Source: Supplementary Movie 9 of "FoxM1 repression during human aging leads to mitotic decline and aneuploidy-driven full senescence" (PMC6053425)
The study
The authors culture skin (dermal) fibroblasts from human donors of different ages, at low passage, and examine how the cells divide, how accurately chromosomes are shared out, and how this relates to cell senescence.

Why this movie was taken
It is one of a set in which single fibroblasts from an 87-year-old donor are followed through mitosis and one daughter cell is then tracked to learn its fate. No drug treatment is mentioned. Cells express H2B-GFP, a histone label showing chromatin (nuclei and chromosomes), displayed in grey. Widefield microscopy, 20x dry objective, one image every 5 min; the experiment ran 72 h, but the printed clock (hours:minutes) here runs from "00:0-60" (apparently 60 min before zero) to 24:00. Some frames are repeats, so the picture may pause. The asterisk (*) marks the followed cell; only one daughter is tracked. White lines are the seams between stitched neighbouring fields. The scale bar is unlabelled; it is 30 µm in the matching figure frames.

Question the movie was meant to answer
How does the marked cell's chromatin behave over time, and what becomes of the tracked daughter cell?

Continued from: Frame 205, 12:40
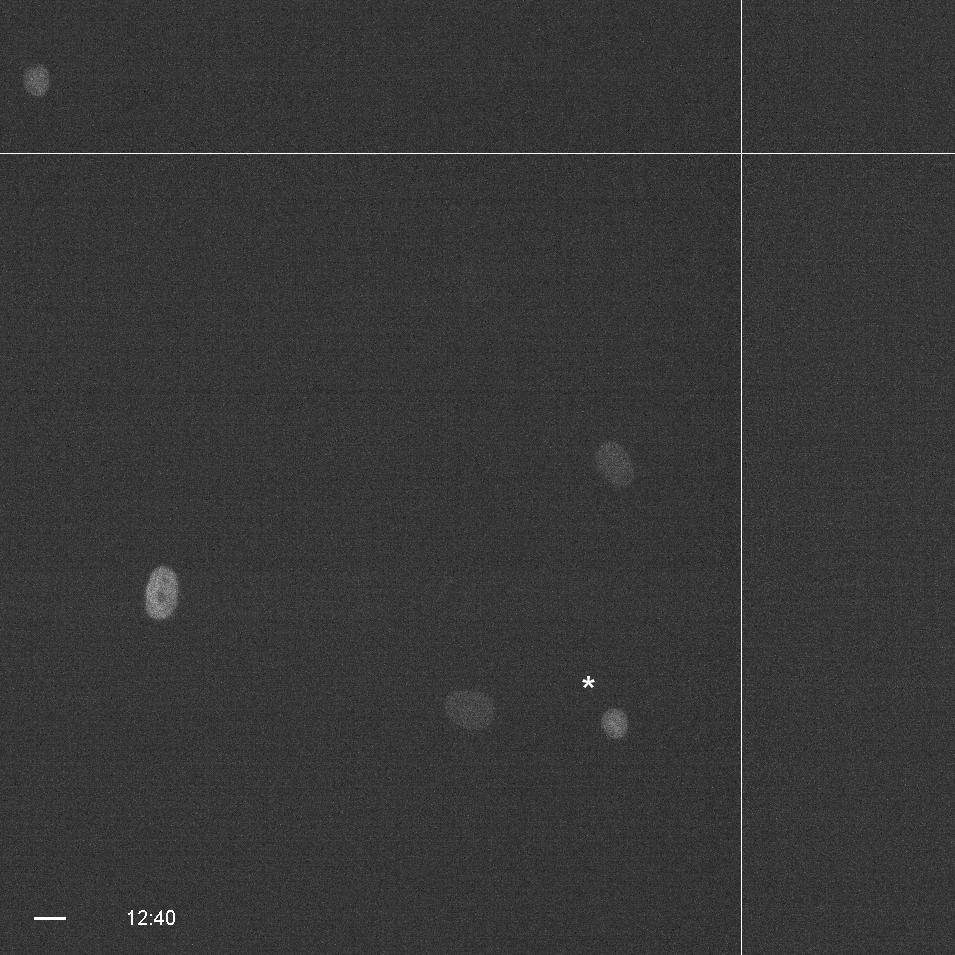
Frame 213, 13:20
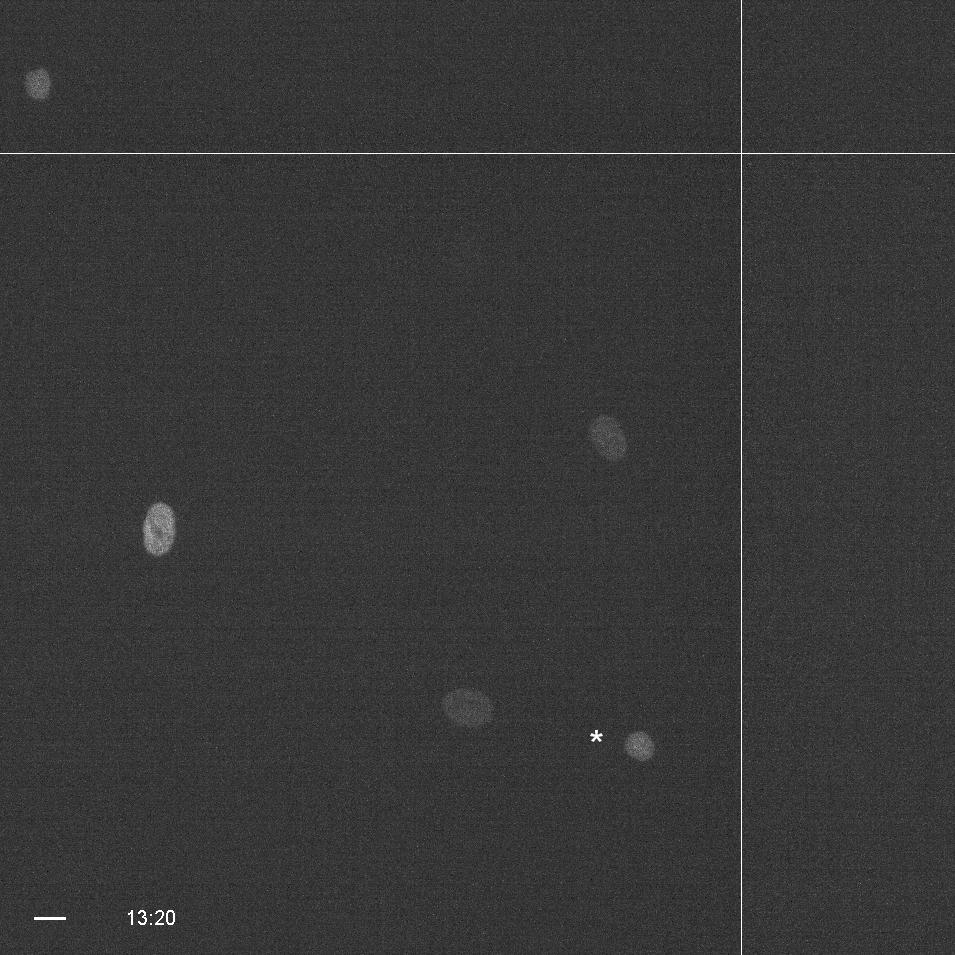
The tracked daughter is coming out of its long directed run while staying in interphase. Its nucleus advances only about one of its own lengths in 40 min, about 60% of its pace over the previous interval and half that of the earlier run, and creeps forward most slowly after about 13:05. The slowing at 12:20 was therefore the start of a lasting decline, not a brief dip. The nucleus keeps the rounder, less stretched outline it reached as the cell slowed, as expected if traction and actomyosin tension along the cell's axis are weaker, although a tilt of the nucleus could look similar.

The upper dim neighbour, nearly still earlier, now shifts about half a nuclear length away from the tracked cell, while the lower one stays put. The larger bright nucleus advances just over one of its own lengths. The slowdown is thus the tracked cell's own rather than a culture-wide effect.

Its chromatin shows no micronucleus, fragmentation or recondensation, and the nucleus continues its slow enlargement. Slowing could reflect repolarization before a turn, or changing adhesion in S phase: in other cells, adhesion complex area increases from G1 to S [PMC6122981]. It is not evidence of senescence, and G1, S phase and early arrest remain indistinguishable.

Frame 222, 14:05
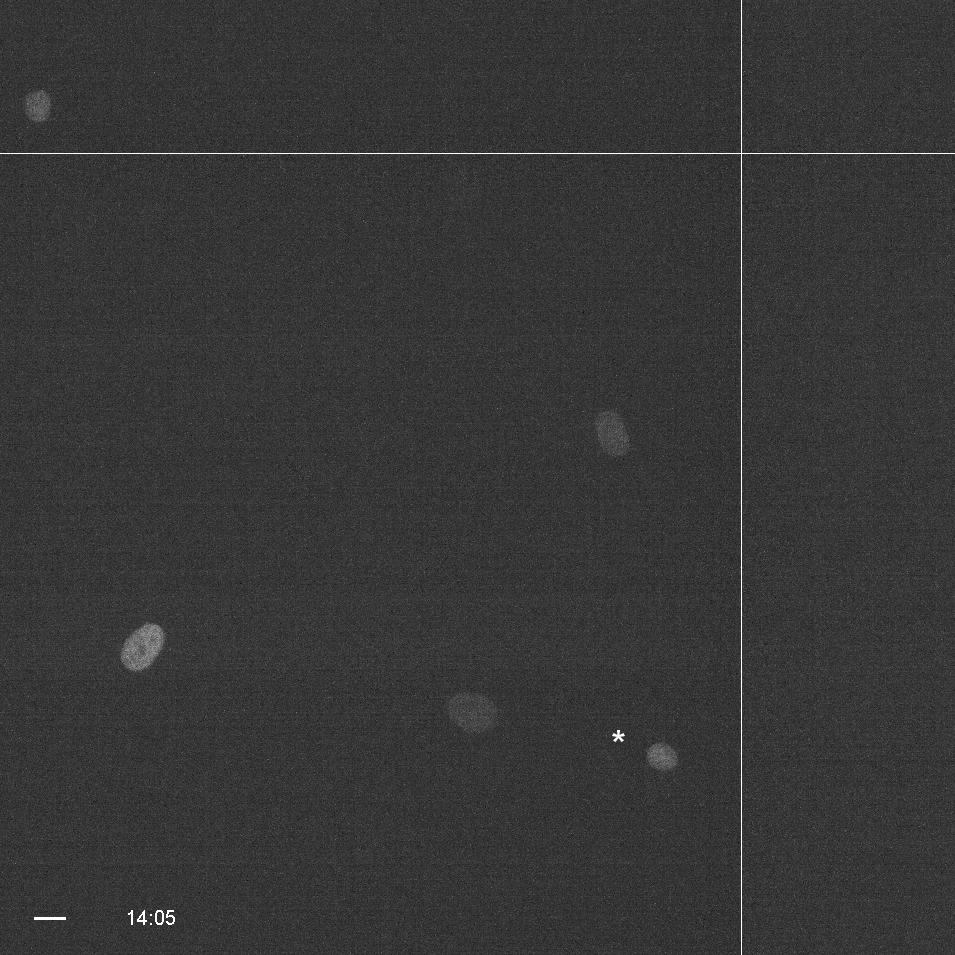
The tracked daughter remains in interphase and is still slow, now creeping away from the lower dim neighbour. Its nucleus covers slightly less than one of its own lengths in 45 min, a little faster after about 13:40, and moves more sideways than before. This lends some support to repolarization before a turn, but it hasn't regained its earlier speed. The neighbour's retreating edge or contact could bias the turn, but cell margins are unseen.

The larger bright cell reverses. Its nucleus edges one way until about 13:30, hovers, then drifts back before shifting nearly two of its lengths between 13:50 and 14:00, turning obliquely and continuing onward. So abrupt a move probably reflects stored tension released as adhesions gave way at its former front, pulling the nucleus toward the opposite end.

The possible sister also creeps less than one length. The tracked nucleus shows no measurable growth over these 45 min, and no micronucleus, fragmentation or recondensation. G1, S phase and early arrest would all look like this.

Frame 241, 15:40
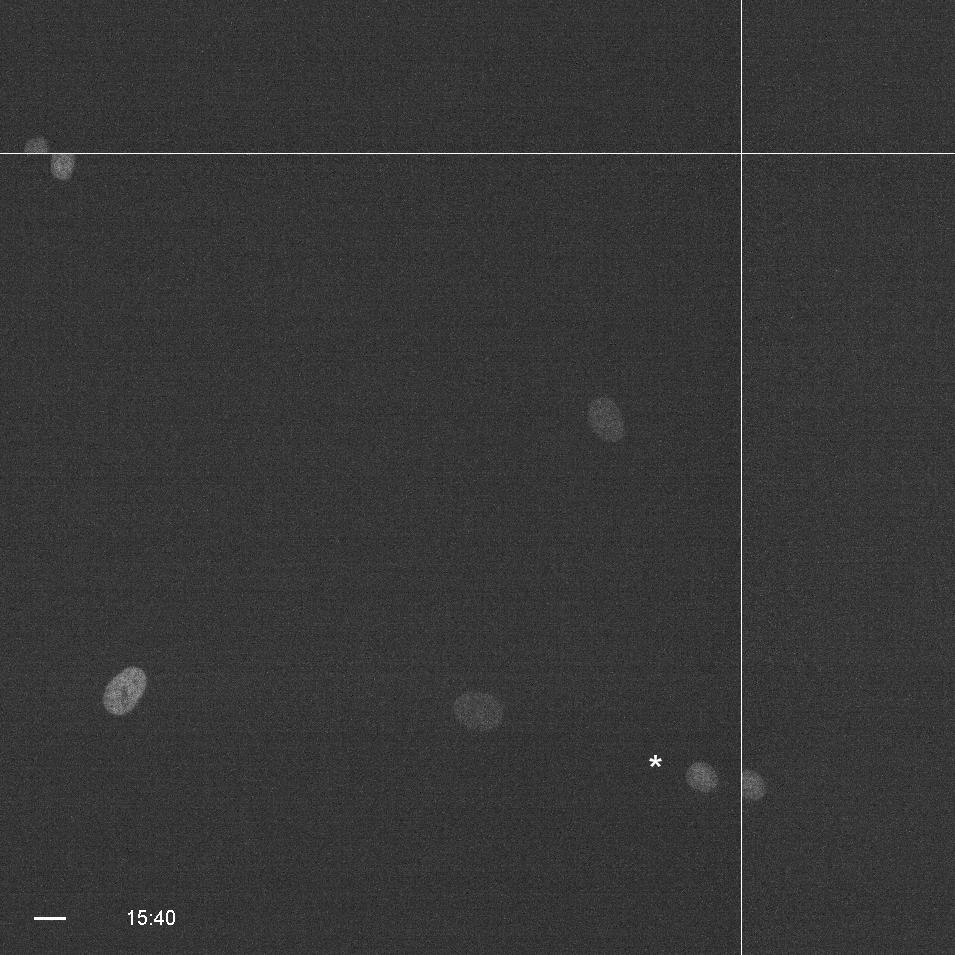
The tracked daughter remains in interphase, and its migration nearly stalls. Its nucleus covers about 0.8 of its own length by 14:35, then only slightly over half a length in the next 65 min, still heading away from the lower dim neighbour. It hasn't turned back, so weak traction along the same axis fits better than the repolarization proposed earlier.

The second nucleus beyond the seam isn't a new daughter: it emerges as a sliver, advances in step with the tracked one, and no mitotic condensation precedes it. It is almost certainly the same nucleus, duplicated by overlapping fields. The possible sister shows the same doubling after moving more than one length to its own seam.

The larger bright cell continues about one length on its reversed course, also decelerating, so a shared influence on motility is possible, though chance suffices.

The tracked nucleus enlarges by nearly a tenth over these 95 min and now has about twice its 03:05 area, with no fragmentation or micronucleus. Growth on this scale fits a cell advancing through G1 and perhaps S phase, but nuclear area is not a DNA measurement and flattening contributes. Fifteen hours after anaphase, the label alone cannot separate G1, S phase and arrest.

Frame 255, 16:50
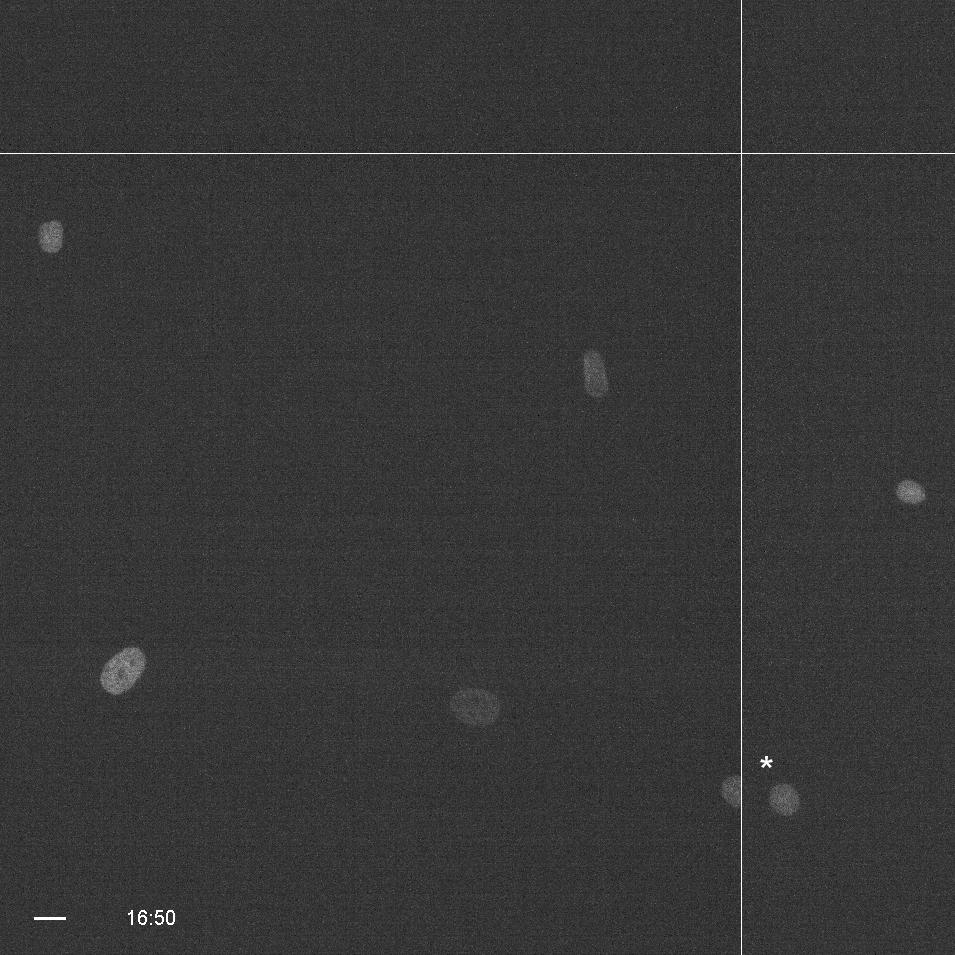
The tracked daughter stays in interphase and partly recovers from its near-stall. Its nucleus creeps about 1.1 of its own lengths in 70 min along much the same heading, nearly twice the last pace but far below the earlier run, then barely moves after 16:40. Weak traction on a retained axis still fits. One copy is cut off at the seam as the other becomes whole, confirming a single duplicated nucleus.

The upper dim neighbour, once almost stationary, moves about one of its own lengths. Its nucleus narrows markedly, probably squeezed by lateral actomyosin cables as the cell polarizes, although tilting could contribute. The possible sister travels over two lengths, while the larger bright cell stalls until about 16:25. These different rhythms weaken the idea of a shared slowdown.

Another small nucleus enters at the opposite edge, so small size alone can't identify the sister. The tracked nucleus shows little further growth, with no recondensation or micronucleus; G1, S phase and arrest remain indistinguishable.

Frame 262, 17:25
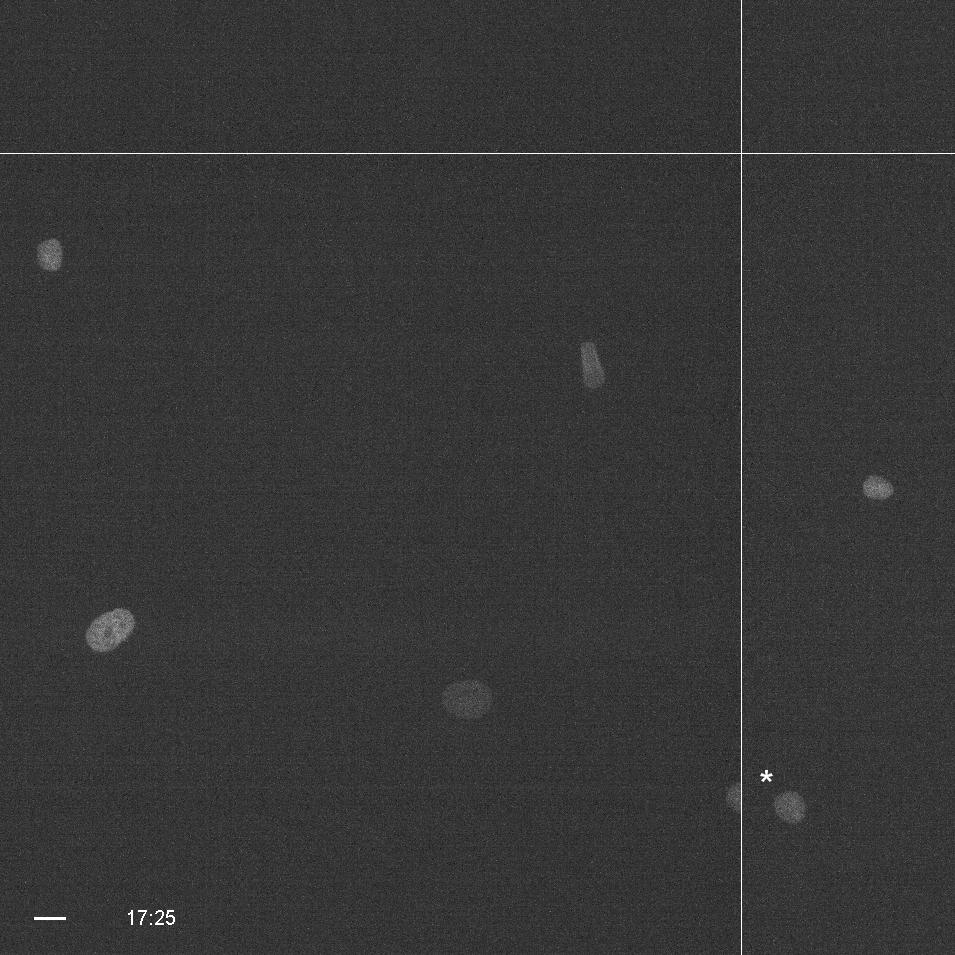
The tracked daughter stays in interphase and falls back almost to a stall, so its recent recovery was brief. Its nucleus creeps only about a third of its own length in 35 min, still away from the lower dim neighbour, which fits weak traction on a retained axis. It remains nearly round and faintly grainy.

Other cells are more active. The newly arrived small nucleus moves about one of its lengths, and the larger bright nucleus about 0.8 of a length, steadily, as its long axis rotates. The slowdown is therefore not culture-wide. The upper dim nucleus becomes wedge-shaped and shifts slightly toward its narrow end, probably because cytoskeletal compression is uneven along it, although folding or tilting could contribute. Even the lower dim nucleus, long nearly still, drifts about a fifth of a length.

The tracked chromatin shows no recondensation, fragmentation or micronucleus. Almost 17 h after anaphase, no second mitosis is approaching visibly, but G1, S phase, G2 and arrest remain indistinguishable.

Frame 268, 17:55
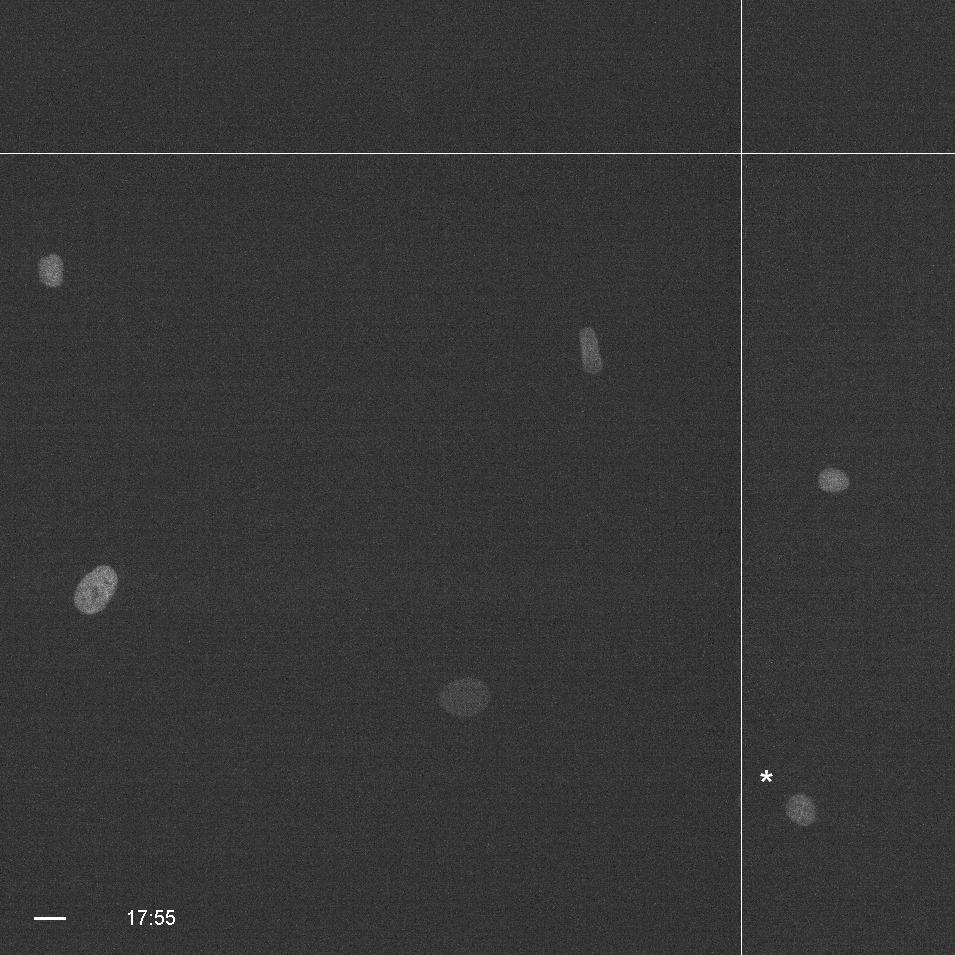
The tracked daughter stays in interphase and keeps creeping, about a third of its nuclear length in 30 min, mostly after 17:40. The heading is still away from the lower dim neighbour, which fits weak traction on a retained axis. Its seam copy shrinks and vanishes as the nucleus moves on, as expected for one nucleus imaged twice.

The other cells show that the culture still supports migration. The newly arrived small nucleus speeds up, covering about one and a half lengths. The larger bright nucleus moves steadily over about three quarters of a length as its long axis turns closer to its path, probably as the cell's actin cables realign. The upper dim nucleus advances narrow end first, mainly after 17:40, while its wedge evens into a rod. That reversibility suggests changing cytoskeletal compression, though tilting remains possible.

The tracked chromatin shows no clear growth, recondensation or micronucleus in this half hour. Over 17 h after anaphase, a cell in G1, S or G2 and an arrested one would all look like this.

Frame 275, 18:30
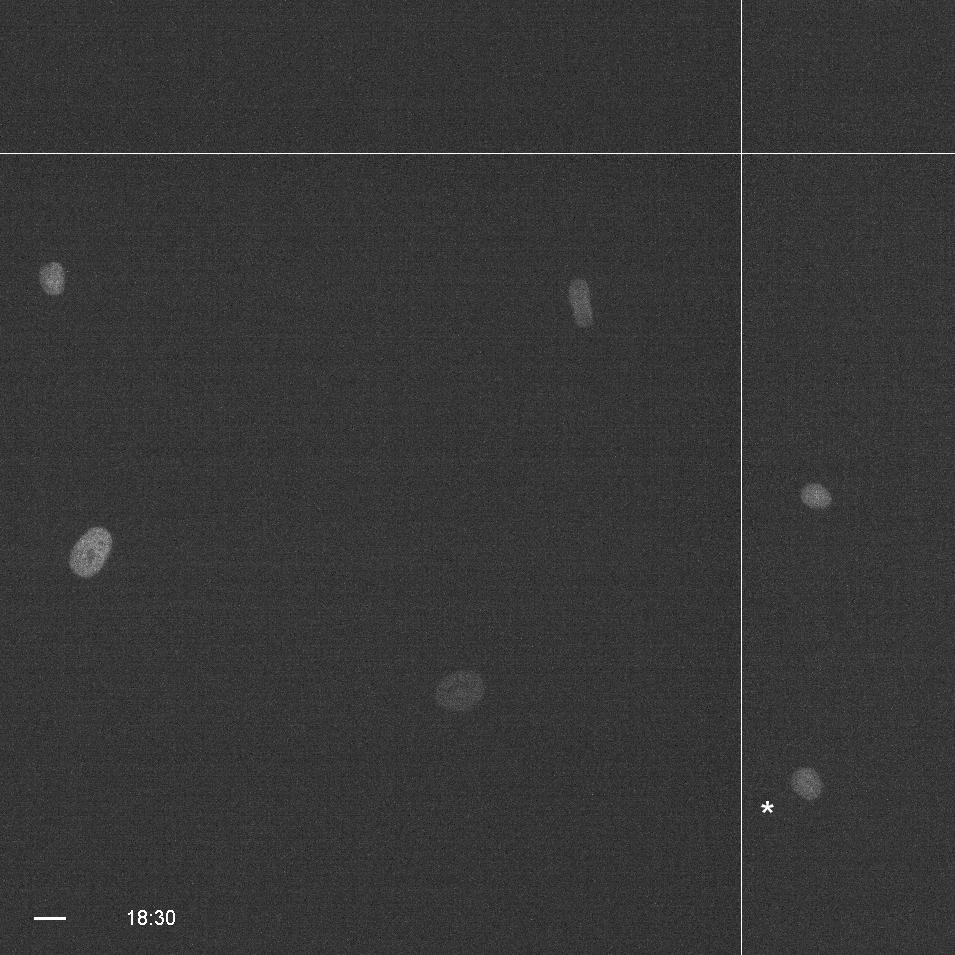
The tracked daughter stays in interphase but breaks out of its creep and turns. Its nucleus moves about 0.8 of its own length in 35 min, mostly after 18:10, and now heads across its old path toward the newly arrived small nucleus, so its distance from the lower dim neighbour barely changes. The earlier view that weak traction on a retained axis explained the stall now looks incomplete: probably the old front lost traction and Rac/Rho-dependent polarity rebuilt protrusion on another side.

The newly arrived nucleus also slows and bends toward the tracked one after about 18:05. Their gap shrinks but is still about nine nuclear lengths, so mutual attraction is not established. The upper dim rod-shaped nucleus speeds up, covering about one length along its long axis, as expected for a polarized, elongated fibroblast.

The tracked chromatin shows no clear enlargement, recondensation or micronucleus. Renewed motility shows a responsive cytoskeleton, but does not tell a cell progressing through G1, S or G2 from an arrested one.

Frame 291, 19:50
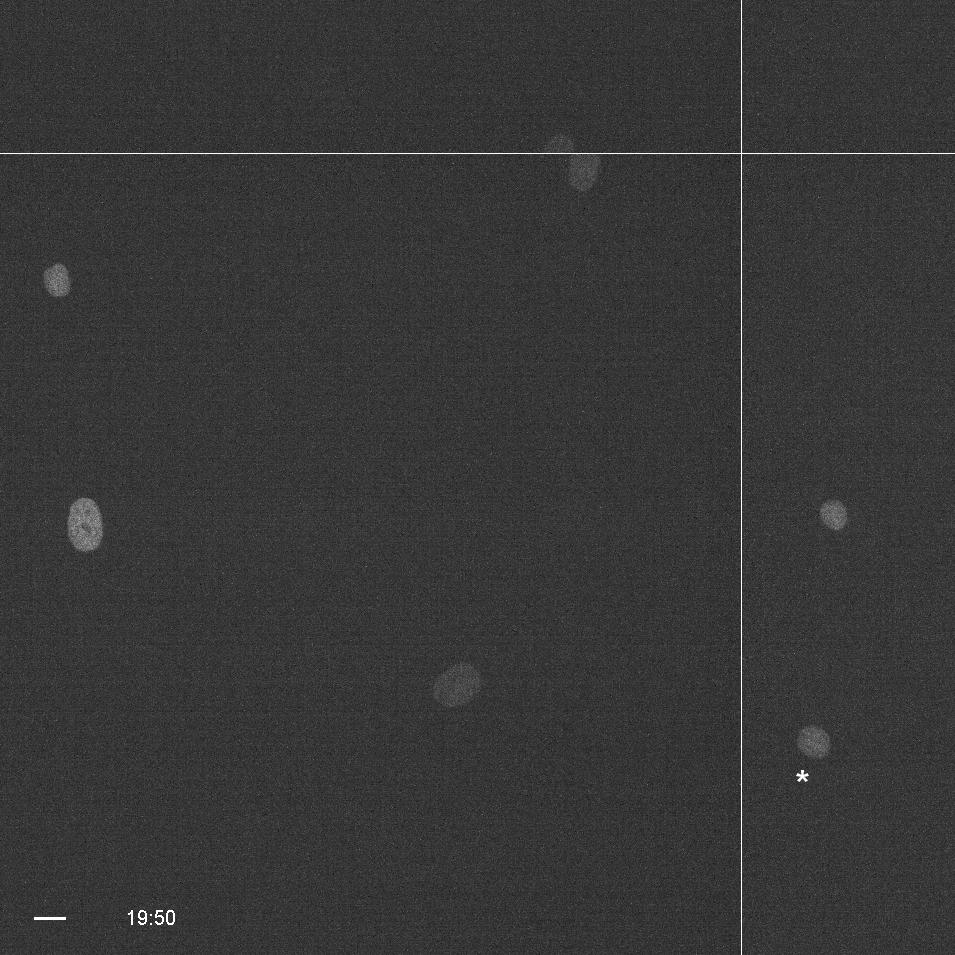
The tracked daughter stays in interphase, and its rebuilt polarity carries it about one nuclear length along the new heading by 19:10. It then slows to roughly a third of a length over the next 40 min, so the turn has not restored sustained migration. The newly arrived small nucleus approaches until 19:10, then veers sideways with about seven nuclear lengths still between them, which weakens the mutual attraction suggested earlier.

The upper dim cell runs about two and a half of its own lengths, fastest before 19:00. As it decelerates, its nucleus broadens from a rod to a dimmer oval, probably because lateral actomyosin compression relaxes and the nucleus flattens. Its second image at the seam is almost certainly field overlap, since no condensation precedes it. The larger bright nucleus moves only half a length while rotating, and the possible sister barely moves.

The tracked nucleus becomes slightly rounder and about a tenth larger over this interval, with no recondensation or micronucleus. It now matches the size of its mother's nucleus in the hour before her NEB. That is what a cell nearing the end of its cycle would show, but flattening and arrest without division can also enlarge a nucleus. More than 19 h after anaphase, the phase is still not settled.

